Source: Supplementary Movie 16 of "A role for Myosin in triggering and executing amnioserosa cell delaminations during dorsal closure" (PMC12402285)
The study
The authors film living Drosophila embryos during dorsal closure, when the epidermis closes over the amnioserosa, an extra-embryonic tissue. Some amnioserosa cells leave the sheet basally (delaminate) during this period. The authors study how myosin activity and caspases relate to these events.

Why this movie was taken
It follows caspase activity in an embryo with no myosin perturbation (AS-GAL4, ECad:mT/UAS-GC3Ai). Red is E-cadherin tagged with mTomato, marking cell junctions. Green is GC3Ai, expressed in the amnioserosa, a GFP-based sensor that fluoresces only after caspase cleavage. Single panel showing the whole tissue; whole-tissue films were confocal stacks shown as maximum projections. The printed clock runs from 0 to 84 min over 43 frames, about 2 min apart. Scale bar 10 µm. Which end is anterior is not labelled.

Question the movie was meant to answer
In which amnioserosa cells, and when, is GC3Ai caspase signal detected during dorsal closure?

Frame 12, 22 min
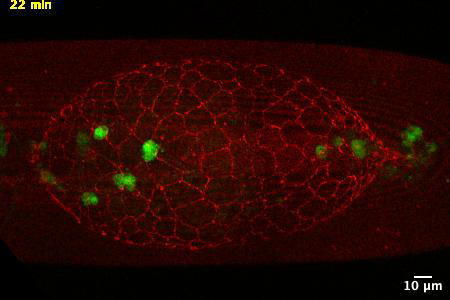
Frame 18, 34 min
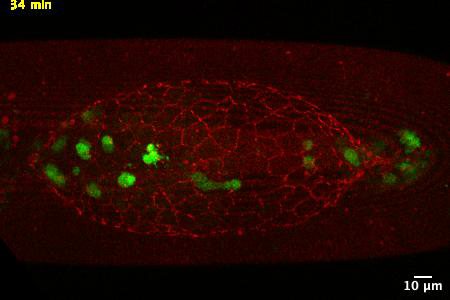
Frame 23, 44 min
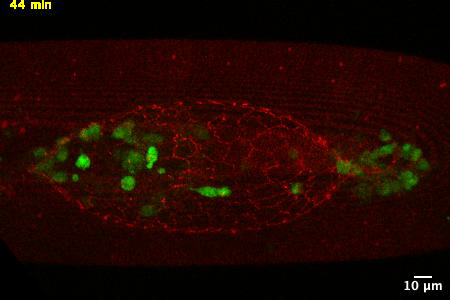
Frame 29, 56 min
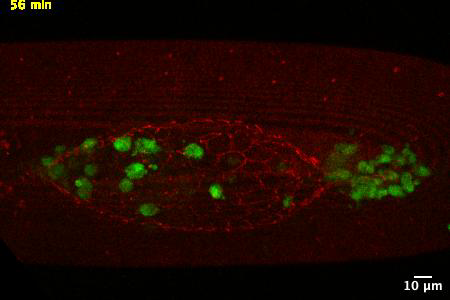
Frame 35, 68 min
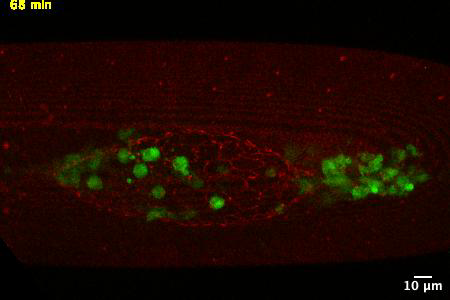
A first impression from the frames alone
A caspase-positive body travels sideways under or through the sheet, against the direction of tissue convergence. Seen: two remnants of the original cluster come to lie beside each other by about 26-34 min and then separate. One stays near the midline. The other moves steadily toward one flank, covering very roughly 25 µm between about 22 and 50 min (near 1 µm per min), and then sits close to the epidermal margin. That flank is moving inward meanwhile, so tissue flow alone does not explain the path, and neither do the two different paths from one starting place. The notes record only an earlier drift of about 7 µm. Inference: the body may be carried by a haemocyte, pushed by the underlying yolk or gut, or sliding free beneath the sheet. Haemocytes are known to engulf dying embryonic cells, but none is labelled here.

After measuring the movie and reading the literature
A dying-cell remnant slides sideways beneath the sheet
In one fly embryo, one of three glowing remnants of dying cells drifted about 25 micrometres sideways in 18 minutes, of which about 16 was its own movement, crossing the cell outlines of the sheet, while the other two shifted sideways about as much as the sheet.

What is missing comes first: this is one body in one embryo, filmed as a flat projection, with no haemocyte, yolk or gut label, and none of the five other movies opened carries this sensor. The motion can be measured; its cause cannot be tested here.

During dorsal closure some amnioserosa cells die and drop out of the sheet. A cluster of them near the right-hand corner of the opening (posterior, judging from Figure 6) breaks up. Two caspase-positive bodies about 5 um across come to lie side by side at 28-34 min and then part.

One body (B) keeps its size and is visible in every frame, so it is one object and not a relay of cells lighting up. Between 30 and 48 min it runs almost straight, 25.5 um towards the lower flank and 13 um away from the corner, at 1.6 um/min, two to three times faster than before or after. Over the same time its twin U and the body at the corner move about 10-11 um the same way.

The whole opening is also shifting down in the picture: the sheet's centre moves 9.4 um. So roughly 9 um of B's journey is shared, and about 16 um is its own. Where both edges could be found, B goes from 46% to 75% of the way across while U stays at 30-38%. B passes cell outlines and stops near the lower margin.

Some measurements cut against the first reading. 'Against convergence' holds only relative to the midline. The lower flank drifts inward in the kymograph but slightly outward when tracked in frames 16-25. And the twin also slips, about 12 um along the long axis, so both bodies are probably loose and differ in degree.

A haemocyte could carry B: the run is directed, intermittent and taken by one of three bodies. But B stays bright for most of the run, and U fades sooner although it moves less. A push by yolk, gut or the folding sheet is nearly as likely; debris in Movie 17 moves as a row, though that measurement is weak.

The source paper says the signal lasts until after fragmentation; in the passages, Figure 6 and supplementary legends I read, nothing follows where remnants go. Clearance of corpses by moving macrophages in fly embryos is known, including with a sensor derived from this one. This is a real but single example of a familiar kind of event. The test is the original z-stack, then a haemocyte label.

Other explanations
1. Passive push by yolk, gut or folding of the shrinking sheet (about 0.4). For: U also slips relative to the sheet; the red haze comes to lie towards the upper flank while B goes to the lower; debris moves as a row in Movie 17. Against: U, 7-9 um away at the start, does not take the lateral run; haze edges coincide with compression blocks.
2. Embryo roll or uneven closure as sole cause (about 0.05). It gives about 9 of 25 um, not the change 0.46 to 0.75 in fractional position.
3. Successive different cells lighting up (about 0.02). Against: steady size, brightness and small steps.
4. A cell still in the sheet (about 0.05). Against: it crosses junctions. For: E-cadherin spots beside it at frames 23-28, unresolved in a projection.
5. A body outside the embryo under the vitelline membrane (about 0.03). Depth is not recorded.

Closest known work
Nearest opened: PMC7612538 (passages only), live tracking of corpse clearance by macrophages in fly embryos with a GC3Ai-derived reporter. Same: caspase-lit corpses followed live, same sensor family. Differs: macrophage focus and no amnioserosa passage found. PMC12402285 (source, opened): same movie; signal persists after fragmentation, fate of remnants not described. PMC10952863 (passages only): review of efferocytosis in the fly embryo; macrophages loaded with corpses still reach wounds; no amnioserosa passage. PMC9574642 (passages only): amnioserosa review; no corpse transport passage. PMC5742343 (searched, no amnioserosa match). PMC7262594, PMC8060507 (not opened). Left as new: one measured sideways run of an amnioserosa remnant relative to the sheet. Older dorsal closure papers outside this library were not checked.

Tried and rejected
Automatic edge detection failed in about half of the frames; only frames where the marks match visible edges were used. Peak linking broke B's track at frame 18 when B and U were adjacent; the local tracker and enlarged frames were used instead. Red excess inside B was too noisy to show whether it carries E-cadherin. Red haze as a yolk marker was rejected because of compression-block edges. Red-spot linking in Movies 15 and 17 gave many fast links in crowded fields and is not trusted; the large outward jump in Movie 15 is probably a mislink. Two of three seeded debris spots in Movie 17 merged. Movie 18 was only viewed, not tracked.

